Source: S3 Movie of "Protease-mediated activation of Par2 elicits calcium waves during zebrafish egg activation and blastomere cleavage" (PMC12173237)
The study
The authors examine how zebrafish eggs are activated on contact with water or medium, which does not require sperm. They use serine protease inhibitors, mutants and calcium imaging to ask what controls calcium inside the egg.

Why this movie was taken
It compares eggs activated with and without benzamidine, a small-molecule inhibitor of trypsin-like serine proteases. Unfertilized eggs were squeezed from a Tg(actb2:GCaMP6s) female, whose eggs contain the calcium sensor GCaMP6s (brighter when calcium rises). Left panel: one egg in E2 medium alone. Right panel: one egg in E2 with benzamidine (40 mg/ml). Fluorescence is shown in pseudo-colour (Fiji "16 colors" table): black and blue are low, then cyan, green, yellow, orange and red, with white highest. Eggs were imaged live and unmounted on a low-power AxioZoom microscope. The printed clock runs from 0 to 620 s after activation, 125 frames, so about 5 s apart. Scale bar 200 µm.

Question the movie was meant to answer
How does the calcium signal in the egg change over time and space after activation, and does it differ between the two conditions?

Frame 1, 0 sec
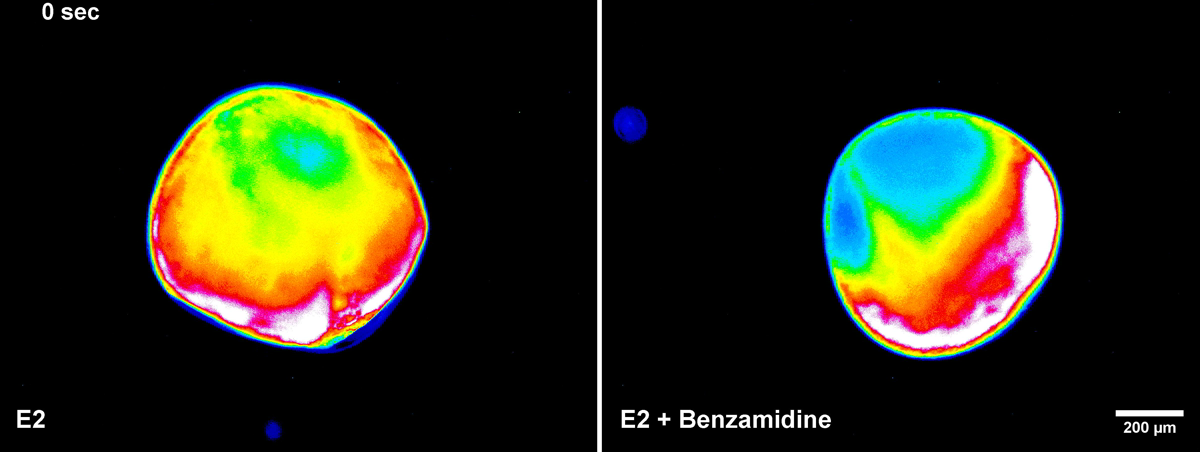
A zebrafish egg is one large cell: yolk mixed with cytoplasm, a cortex lined with secretory cortical granules except at the animal pole, endoplasmic reticulum that stores calcium, and a surrounding chorion. From other work, the ovulated egg waits in metaphase II until activation, and contact with water is enough even without sperm. Cortical and central calcium waves are reported to run from the animal toward the vegetal pole; the cortical wave triggers granule release, which lifts the chorion, and the central one promotes reorganisation of the cytoplasm (PMC8446563). Here maternally loaded GCaMP6s reports that calcium, and benzamidine tests whether a trypsin-like protease helps control it.

At the clock's zero, neither egg is uniform. In E2 alone, GCaMP6s is moderate to high over most of the egg, strongest along one margin, with a small low area near the opposite side. The benzamidine egg is more polarised, with a similarly intense margin but two broad low regions. Calcium has therefore probably already begun to rise from one side in both: in the study's companion recording, eggs of this line are dim and nearly even before activation. Sensor-rich cytoplasm, yolk and orientation may still shape the pattern, and I cannot yet assign the poles. Both eggs still have slightly irregular outlines. With one egg per condition, the difference at this point cannot be credited to the inhibitor; the change over time will be more informative.

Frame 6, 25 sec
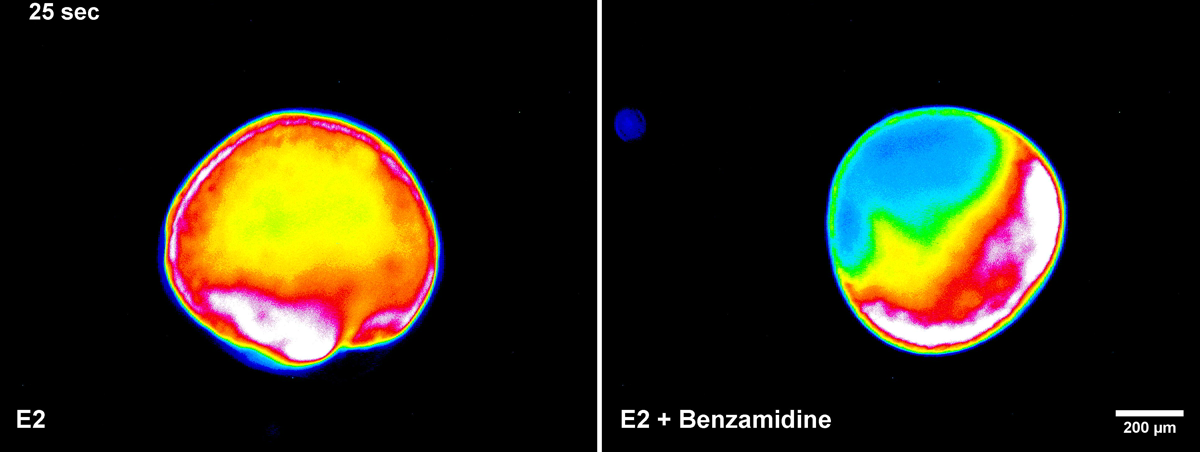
In E2 alone, the egg's calcium rise is now reaching the side farthest from the intense margin. The small low area there fills in over about 15 s, and by 25 s GCaMP6s is high along nearly the whole cortex, while the deeper yolk-rich interior stays moderate. This strengthens the idea of a rise still spreading at time zero. In other eggs, such waves travel as calcium released from the endoplasmic reticulum triggers further release next door; that probably happens here, although an edge-on cortex also looks brighter. The egg drifts by about 85 µm and keeps a cleft at the intense margin, so rolling or contraction may add to the redistribution, but total signal also rises, which movement alone would not easily give.

The benzamidine egg barely changes: its low regions persist and its intense margin does not advance. Because unactivated eggs of this line look dim and even in the companion recording, this polarity is more probably a stalled rise than a standing difference in sensor-rich cytoplasm. That is consistent with, but not proof of, protease-dependent calcium spread.

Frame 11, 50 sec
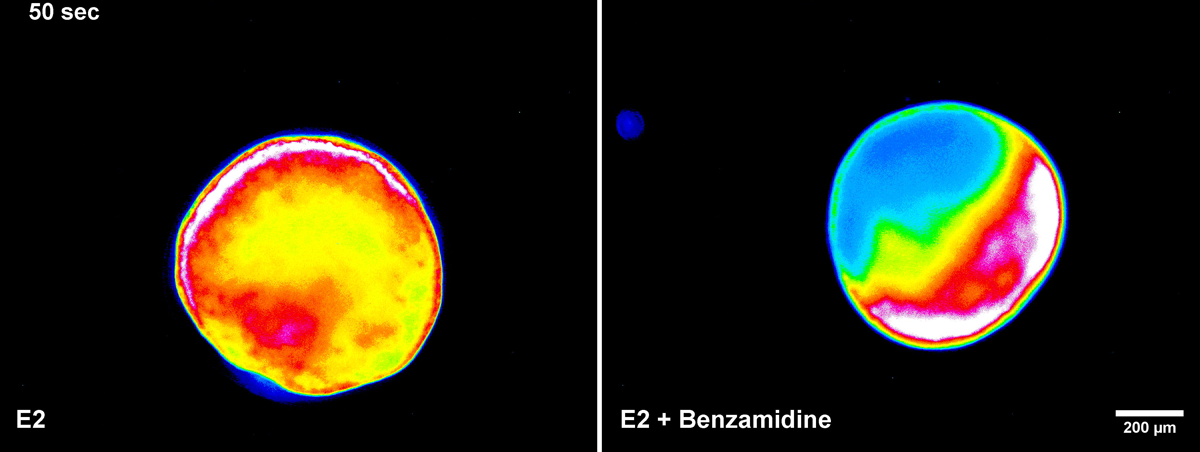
In E2 alone, the calcium rise is passing through the egg: its starting side recovers while the far cortex keeps rising. Between 25 and 40 s, GCaMP6s falls steadily at the formerly intense margin, leaving a shrinking patch, as the opposite cortical band brightens and thickens through 50 s. The egg is drifting all this time, by nearly 80 µm from 25 to 45 s, but the interior texture that can be followed travels with the outline, so the cell is mostly sliding and not rolling. A moving wave therefore explains the exchange better than rotation or fixed sensor-rich cytoplasm, though contraction could still redistribute sensor. Behind the front, pumps are probably returning calcium to the endoplasmic reticulum or out of the cell. The cleft smooths and the egg rounds, perhaps as cortical tension changes or granule membrane is added; granule release itself is not resolved here.

The benzamidine egg keeps its polarity. Its intense margin does not advance, and the low territory deepens and extends slightly, so there is still no sign of calcium spreading, and a stalled wave remains plausible.

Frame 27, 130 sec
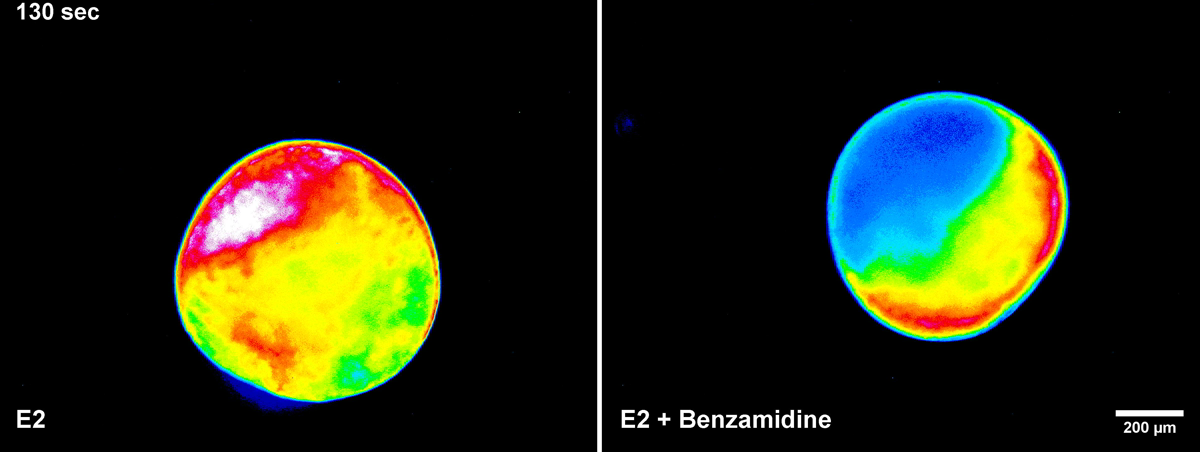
In E2 alone, the calcium rise stops sweeping and narrows to one region. The far cortex stays high from 50 to about 90 s, which suggests sustained release there and not just a passing wavefront. Between 90 and 115 s that band widens into a broad patch reaching inward, while the flanking cortex falls, and by 130 s the margin outside the patch is lower too. Meanwhile the starting side keeps recovering, with low patches growing. Texture elsewhere in the egg shifts by only about 20 to 30 µm relative to the outline, too little turning to bring an edge-on cap so far into view. The patch is therefore more probably a late, local calcium rise or cytoplasm gathering with its sensor, perhaps at the future blastodisc. The egg also finishes rounding.

In the benzamidine egg, GCaMP6s falls steadily on both sides of an almost stationary boundary. Fixed sensor-rich cytoplasm could explain the boundary but not the fall, which suggests that calcium is being cleared without having spread, though bleaching may contribute.

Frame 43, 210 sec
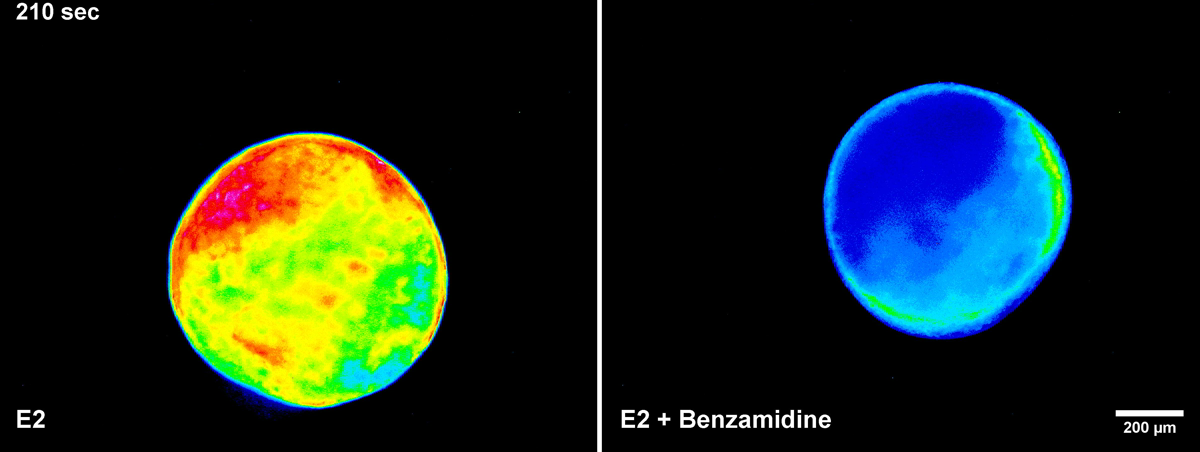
Both eggs are now lowering calcium, but at very different rates. In E2 alone, recovery is slow: the far-side patch fades gradually without spreading or moving, and most of the egg stays well above its low patches, which deepen on the starting side. A patch that dims in place argues against continued rotation; it fits waning calcium release, probably in gathered cytoplasm. The interior grows more mottled, perhaps as cytoplasm separates from yolk, and from about 170 s two small interior spots begin to brighten against this general fall, by local release or pooling of sensor.

In the benzamidine egg, GCaMP6s collapses, dropping steadily through 210 s. The inner part of the high territory fades first, leaving a thinning cortical crescent. Calcium removal probably outpaces release, with the crescent marking residual calcium or sensor-rich cortex. Bleaching now looks a weaker explanation, since the E2 egg falls far less if imaged alike. Both outlines widen slightly, possibly from early chorion lifting or egg flattening, so benzamidine's effect on granule release remains unresolved.

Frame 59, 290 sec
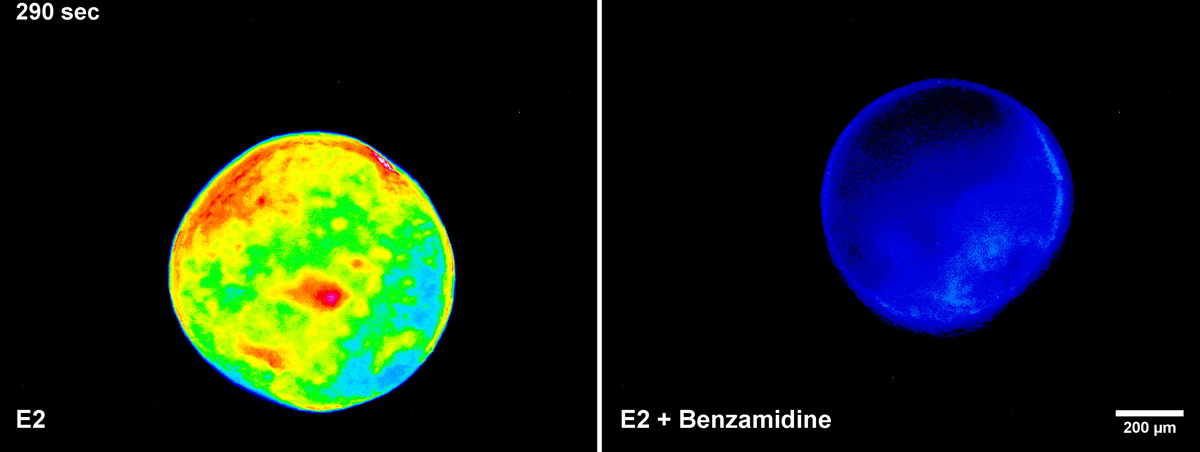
In E2 alone, calcium is falling across much of the egg but rising mainly at one interior focus, so recovery is no longer uniform. The far-side patch shrinks back toward the cortex as low regions broaden on the starting side. Meanwhile the focus, faint at 210 s, brightens almost in place until about 265 s and then holds; a smaller spot beside it gains briefly and levels off by about 230 s. Rotation or bleaching would not explain a stationary gain amid general dimming. Local calcium release is possible, but so is sensor-rich cytoplasm pooling between yolk masses. A tiny spot at the far cortex also brightens by 230 s and stays intense, though its identity is unclear.

The benzamidine egg keeps losing GCaMP6s signal on both sides, reaching the bottom of the display range in part of the low territory. The cortical crescent fades too, leaving an irregular inner patch and a thin rim, so it was not a lasting calcium reserve. Calcium clearance without renewed release fits best, but sensor leakage or acidification at this high dose could also lower the signal.

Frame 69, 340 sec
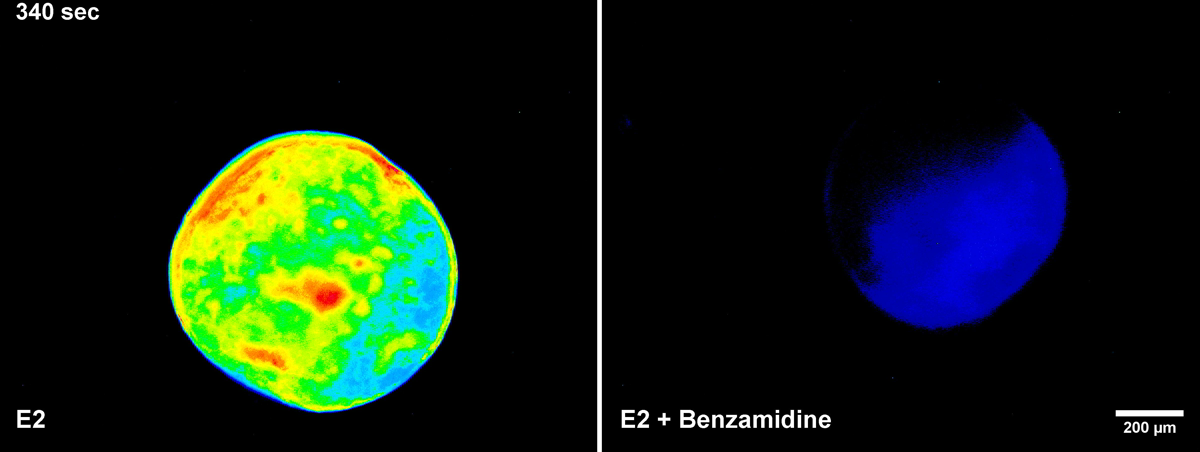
In E2 alone, the egg's calcium keeps winding down slowly, and the interior focus has now joined the decline. Its peak dims from about 315 s without the focus moving or spreading, so it seeds no new wave. That suits a brief local release now waning, but pooled sensor-rich cytoplasm would also dim as calcium falls around it. The far-side patch retreats further toward the cortex, the tiny intense cortical spot fades, and low regions broaden on the starting side. The mottling otherwise keeps its layout, so cytoplasm shows little large-scale movement here.

The benzamidine egg nears the bottom of the display range. Its inner patch and cortical rim lose their remaining excess, leaving a nearly even, dim half. The dark area's advance is probably overall dimming crossing the display floor, not a travelling front, and the vanished edge does not mean the egg shrank. The dim half may now be mostly resting sensor or yolk autofluorescence, with no sign of renewed calcium release.

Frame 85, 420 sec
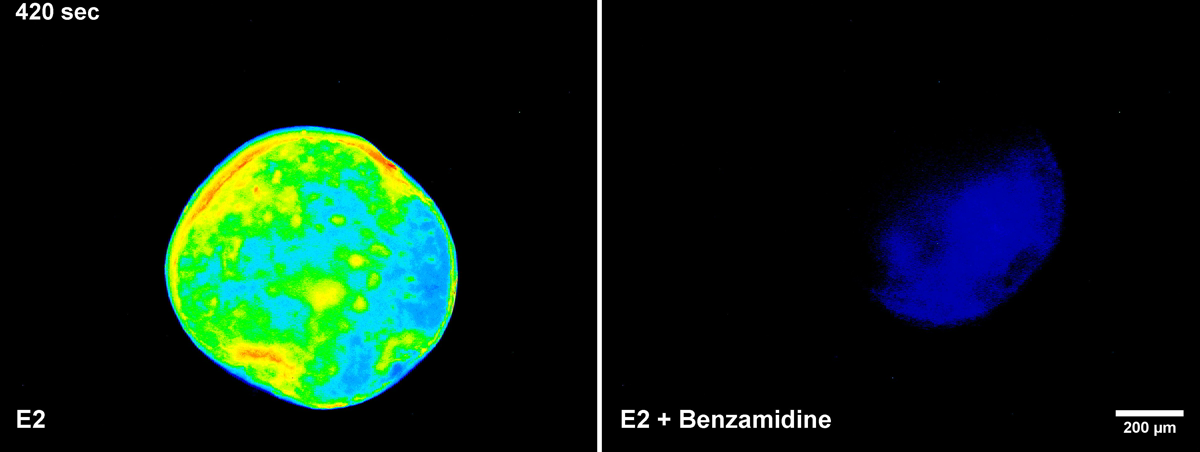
The E2 egg is still slowly clearing calcium, and its interior focus is fading into the general decline. GCaMP6s there falls steadily without the focus moving, ending only modestly above its surroundings, while a patch near the neighbouring margin dims much less. This uneven loss favours a local calcium release that has waned over a fixed pool of sensor-rich cytoplasm, although the pool could also be thinning. Low regions now join across the interior, and the far-side patch retreats to a cortical band, so the cortex recovers last, through lingering release or because sensor-rich cytoplasm remains there.

The benzamidine egg dims mainly until about 380 s, then changes little, as expected when calcium or sensor signal nears a floor. A dark pocket opens beside the once-brighter margin, leaving the interior as the strongest residual signal, probably resting sensor or yolk autofluorescence. No renewed calcium rise appears.

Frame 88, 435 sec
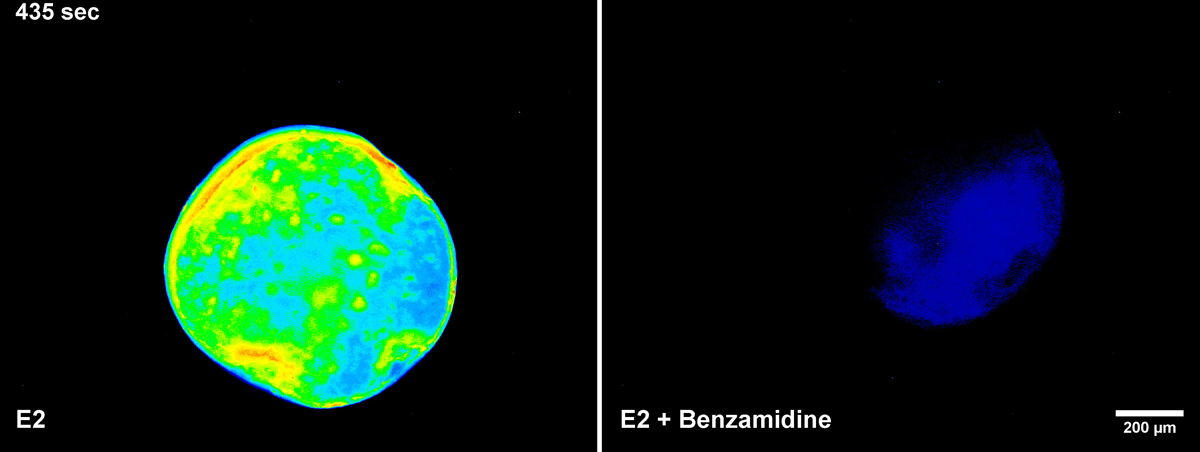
In E2 alone, the egg's interior focus loses calcium faster than the cytoplasm around it. GCaMP6s there falls at each step over 15 s, and the focus is now only slightly above its surroundings. Small bright spots right beside it keep their shape and nearly all their signal, so bleaching or general dimming cannot account for the difference. Those spots are probably fixed islands of sensor-rich cytoplasm between yolk masses. The focus behaves more like a local calcium release that has ended, with pumps now clearing what remains, although sensor-rich cytoplasm slowly thinning or moving out of focus could look similar. The far cortical band and the patch near the neighbouring margin change little, so the cortex is still the slowest part to recover.

The benzamidine egg stays close to its floor, losing only a little signal at its faint edges. Its calcium shows no delayed rise, which makes a merely slowed wave less likely.

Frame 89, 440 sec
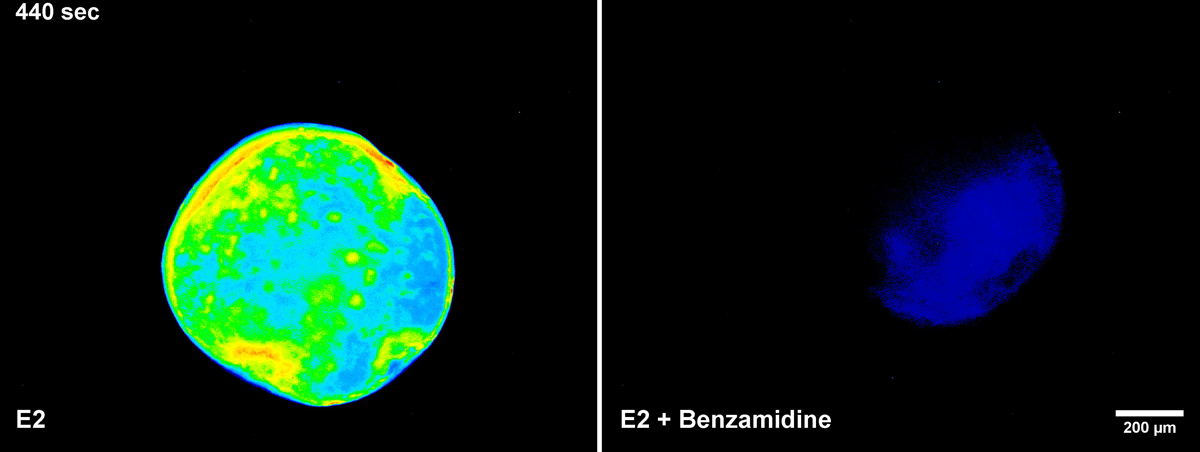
In E2 alone, the egg continues its slow calcium recovery, with only a slight change in 5 s. GCaMP6s at the interior focus slips a little further, leaving it barely above the surrounding cytoplasm, while the compact spots beside it keep their signal. This continues the earlier uneven decline, and fits a waning local release better than uniform dimming. The most intense streak in the far cortical band also thins and breaks up, following its shrinkage over the previous 20 s, so even the slowest-recovering cortex is probably clearing calcium. A faint curved strip near the starting-side margin looks slightly stronger, which a small tilt could cause.

The cortex, spots and outline all shift together by about 10 µm, so the whole egg has drifted; this is not cytoplasm streaming or a calcium front moving.

The benzamidine egg shows no clear change and no renewed calcium rise. Its faint residual signal still probably reflects resting sensor or yolk autofluorescence.

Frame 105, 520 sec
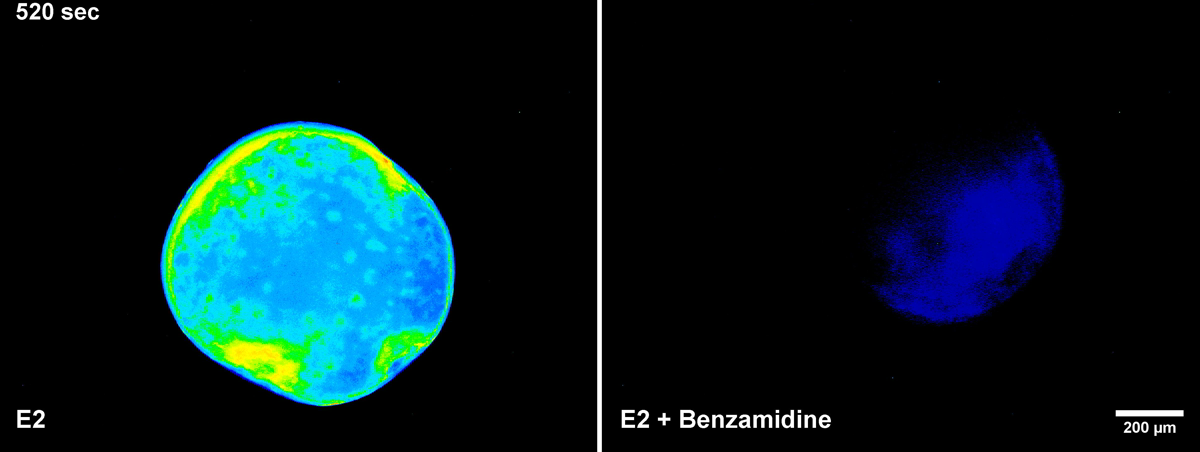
In E2 alone, calcium clearance now spreads through the whole interior, leaving the cortex as the main holdout. The former focus merges with its surroundings by about 465 s, the central cytoplasm then drops steadily, and the small spots fade in place through 520 s, most of them ending only slightly above their neighbours. My earlier use of those spots against general dimming held only briefly: they fit sensor-rich islands that follow the same falling calcium, although slow bleaching could add to the loss.

The far cortical band thins from its inner edge, and the patch near the neighbouring margin loses its peak but stays high. The curved strip farther along the starting side strengthens a little until about 450 s and then declines, so a small local release or gathering of cytoplasm probably interrupts its recovery. Pumps probably clear the interior while the cortex keeps some release or simply holds more sensor. The layout and outline barely change, so this is not large-scale cytoplasmic flow, and no blastodisc can be identified.

The benzamidine egg dims slightly further as its dark pockets and faint edges widen, still with no calcium rise.

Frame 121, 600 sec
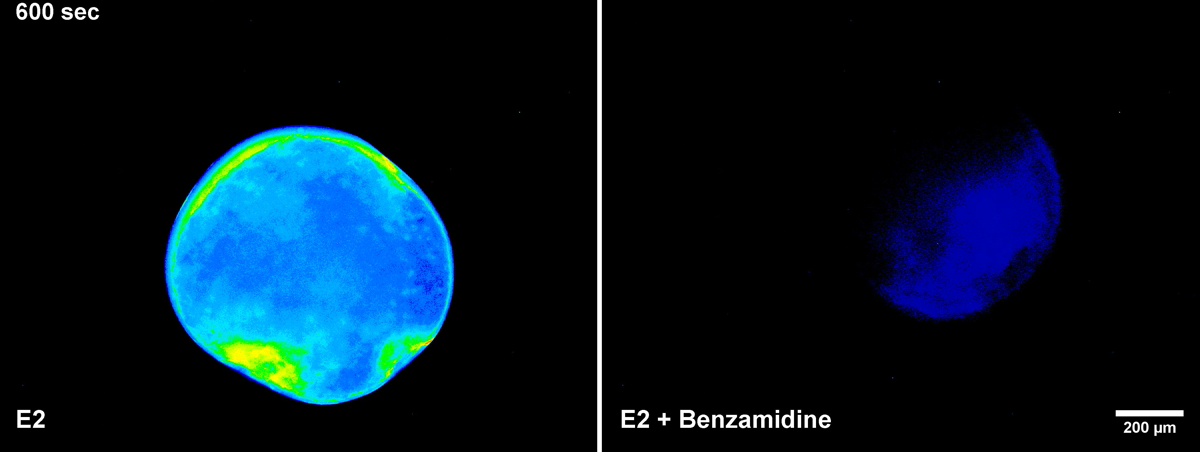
The E2 egg keeps clearing calcium, and its interior is becoming more uniform. GCaMP6s falls gradually through the central cytoplasm, while most of the small spots fade in place, many by 560 s and nearly all by 600 s. I had treated these as fixed sensor-rich islands, but they lose contrast even relative to their surroundings, so they more likely held locally higher calcium, dispersed, or left focus as cytoplasm drained from between the yolk.

The far cortical band also thins and dims steadily, so its cortex is recovering too. The patch near the neighbouring margin loses about half its most intense area, yet it dims proportionally less than the centre and is now the strongest broad signal. Bleaching alone is a poor explanation for that difference; lingering release or gathering cytoplasm fits better, but neither identifies it as a blastodisc.

The benzamidine egg dims marginally until about 560 s and then regains a trace of signal, mainly along one cortical edge. That change is too faint, so close to the display floor, to call a calcium rise, and nothing resembling a delayed wave appears by 10 min.

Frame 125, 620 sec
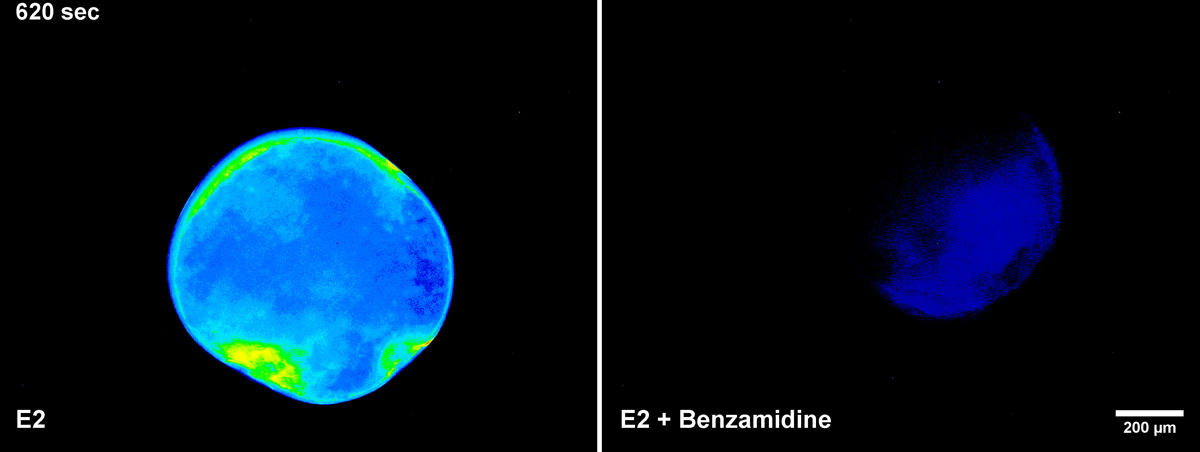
The E2 egg is still clearing calcium slowly when the movie ends and has not reached a floor. Over these 20 s, GCaMP6s falls in small steps: low regions widen and join through the central cytoplasm, a darker pocket grows near one flank, and the far cortical band keeps thinning and losing its peaks. The patch near the neighbouring margin loses some of its most intense area but dims proportionally less than the centre, so recovery remains regionally uneven. Lingering release or thicker, sensor-rich cytoplasm could sustain that patch, and its identity as a blastodisc remains unproven.

The benzamidine egg stays near its floor, its faint signal level or very slightly higher, with nothing that amounts to a calcium rise.

Across the movie, the E2 egg shows a spreading rise, local persistence and slow recovery, while the benzamidine egg shows an early decline without visible spread. This is consistent with a trypsin-like protease supporting calcium elevation, but one egg per condition cannot exclude off-target effects, toxicity or egg quality.

